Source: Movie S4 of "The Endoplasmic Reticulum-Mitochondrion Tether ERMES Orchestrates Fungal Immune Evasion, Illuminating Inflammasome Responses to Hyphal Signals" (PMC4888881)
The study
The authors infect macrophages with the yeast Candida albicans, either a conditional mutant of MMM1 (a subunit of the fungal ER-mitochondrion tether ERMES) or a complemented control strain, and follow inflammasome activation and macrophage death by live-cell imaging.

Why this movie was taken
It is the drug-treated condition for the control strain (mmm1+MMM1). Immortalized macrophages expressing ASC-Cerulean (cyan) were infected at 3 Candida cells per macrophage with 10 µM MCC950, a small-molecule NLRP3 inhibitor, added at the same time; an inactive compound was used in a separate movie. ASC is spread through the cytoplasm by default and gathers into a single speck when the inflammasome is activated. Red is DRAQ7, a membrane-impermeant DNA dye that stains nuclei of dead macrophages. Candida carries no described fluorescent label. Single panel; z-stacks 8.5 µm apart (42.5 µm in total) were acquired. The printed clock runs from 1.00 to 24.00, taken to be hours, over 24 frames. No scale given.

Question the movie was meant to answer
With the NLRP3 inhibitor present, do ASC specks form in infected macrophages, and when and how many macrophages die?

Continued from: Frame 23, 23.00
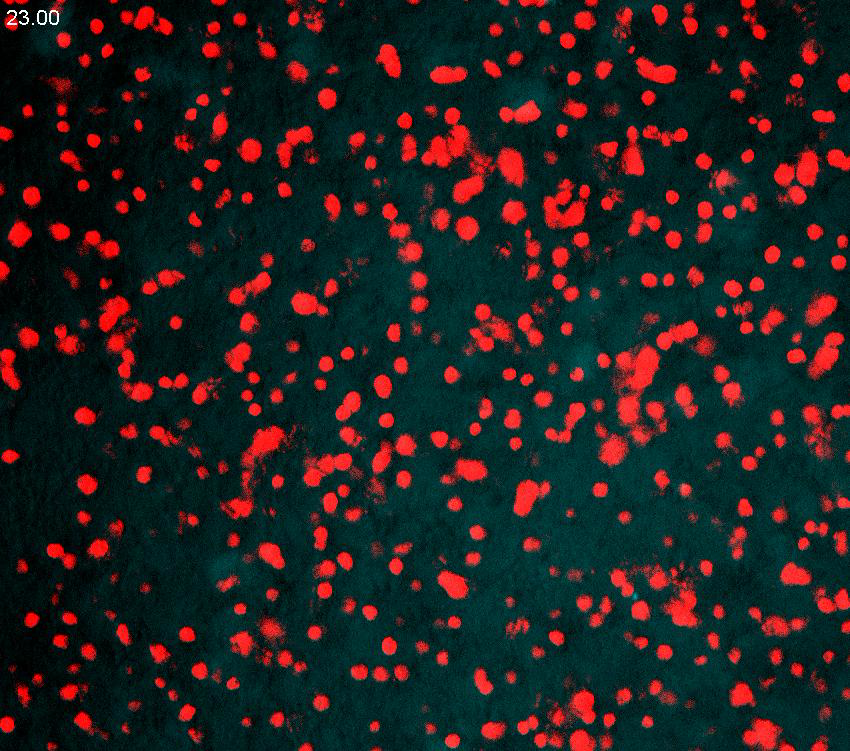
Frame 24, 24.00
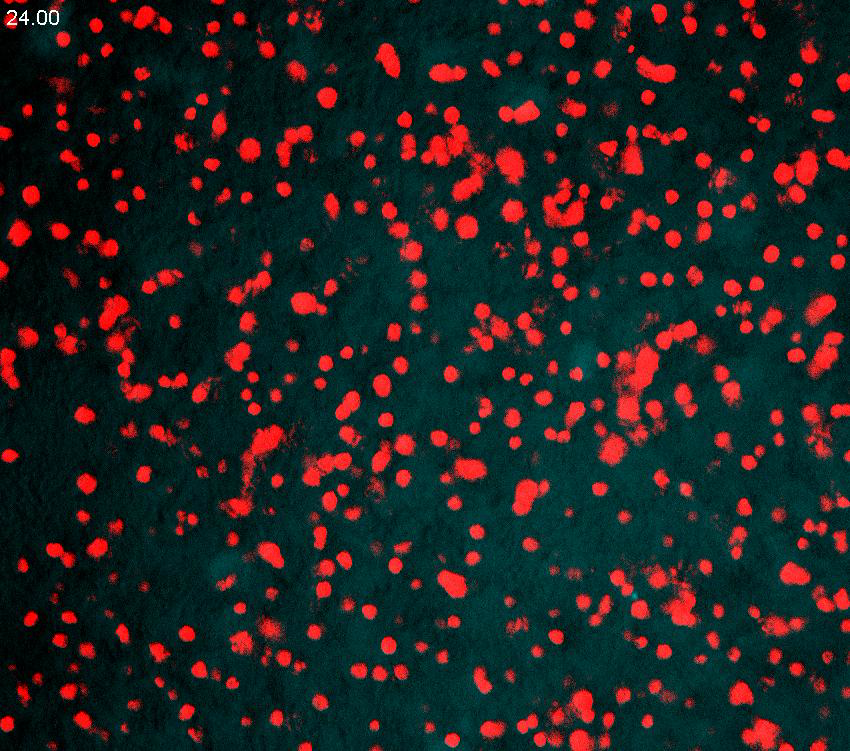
The macrophage population has reached its endpoint, and almost nothing changes in the final hour. DRAQ7-positive nuclei keep their number and positions, while some granular remains fade slightly as DNA probably disperses. One small, faint nucleus near the large elongated dead cluster stains a little more strongly, but this could be late dye loading or a focus shift and is too slight to count as a death. A blurred ASC-Cerulean patch beside that cluster persists without condensing, and could be a last intact cell or residual haze.

No new speck forms, and the isolated one remains only as a faint point. Over 24 h with MCC950, specks were therefore rare, yet nearly all macrophages died: a small early wave, a pause, then a steep second wave from about 10 h that levelled off after 17 h. This supports a largely NLRP3-independent late death, probably from hyphal damage or glucose depletion, although hourly sampling and widely spaced z-planes could have missed some specks.

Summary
*Candida* stress normally activates NLRP3, which gathers ASC into one speck per macrophage and can trigger lytic death. MCC950 blocks NLRP3 upstream of ASC. Here nearly all macrophages kept ASC-Cerulean diffuse, yet the population died in two waves. DRAQ7-positive objects rose from about twenty at 1 h to about fifty-five at 3 h, perhaps partly from handling or drifting corpses, stayed near sixty to 6 h, then crept to about ninety at 10 h. They climbed steeply from 11 to 14 h, slowed by 17 h and levelled off near four hundred by 20 h, when few intact cells remained. The layer stopped rearranging between about 6 and 12 h, largely before the steep wave. In several cells that could be followed, diffuse ASC disappeared as a DRAQ7-stained nucleus appeared, with no speck seen, which fits lysis and leakage of soluble ASC. By 23–24 h almost no distinct ASC-bearing cells remained. The inactive-compound movie shows many more specks and early deaths but a late wave of similar timing and size. The late wave therefore probably bypasses NLRP3, through hyphal damage or glucose depletion, but the fungus itself is not visible.

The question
Specks do form, but rarely: never more than about two or three compact ASC points at once, one near the field's edge at 2–3 h, one at 3 h, one at 7 h, and the two clearest from 10 and 11 h. Some may be the same speck seen twice. The inactive-compound movie, measured the same way, has about 25 at 1 h and 30–50 at 4–6 h. MCC950 therefore strongly reduces specks. It also goes with fewer early deaths (about 60 stained objects at 4–6 h against 100–115, from starting counts of about 20 and 40), but barely shifts the late wave: half the final number is reached at about 12 h here and 11 h there. Each condition is one field, hourly sampling and 8.5 µm z-spacing could miss specks, and touching nuclei lower the counts. In other work MCC950 likewise prevents the early phase of death, while late death follows glucose starvation and, in a poorly hyphal strain, is little changed by MCC950 (PMC7433900).

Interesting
1. Death nearly pauses between about 4 and 6 h and stays slow to 10 h. The inactive-compound movie also has a lull, from about 5 to 9 h, so the lull does not depend on NLRP3 inhibition. It could separate early casualties from a later fungal process that needs hyphal growth or nutrient loss. The lull is fairly certain, its cause is not. Test: uninfected MCC950-treated cells, glucose add-back, and a hypha-defective strain.

2. One speck has no stain at 11 h, a faint smudge beside it at 12 h and an overlapping stained nucleus at 13–14 h; the other persists to 24 h. NLRP3 may have escaped inhibition, as residual specks under MCC950 in other work suggest (PMC7433900), or another sensor may have assembled ASC; specks may also outlast their cells. Confidence is low for the cause and moderate for persistence. Test: MCC950 dose series, NLRP3-deficient cells, and faster imaging.

3. Macrophages and corpses stop moving well before most cells die: by 7–8 h about half the dead nuclei hold their place from hour to hour, against about one in twenty at first. The inactive-compound movie stills on a similar schedule, but under MCC950 the mmm1 mutant's layer keeps rearranging past 12 h. Hyphae may trap the layer, or starving cells may lose motility. Confidence is good for the arrest, low for its cause. Test: fluorescent *Candida* with cell tracking, and glucose add-back.

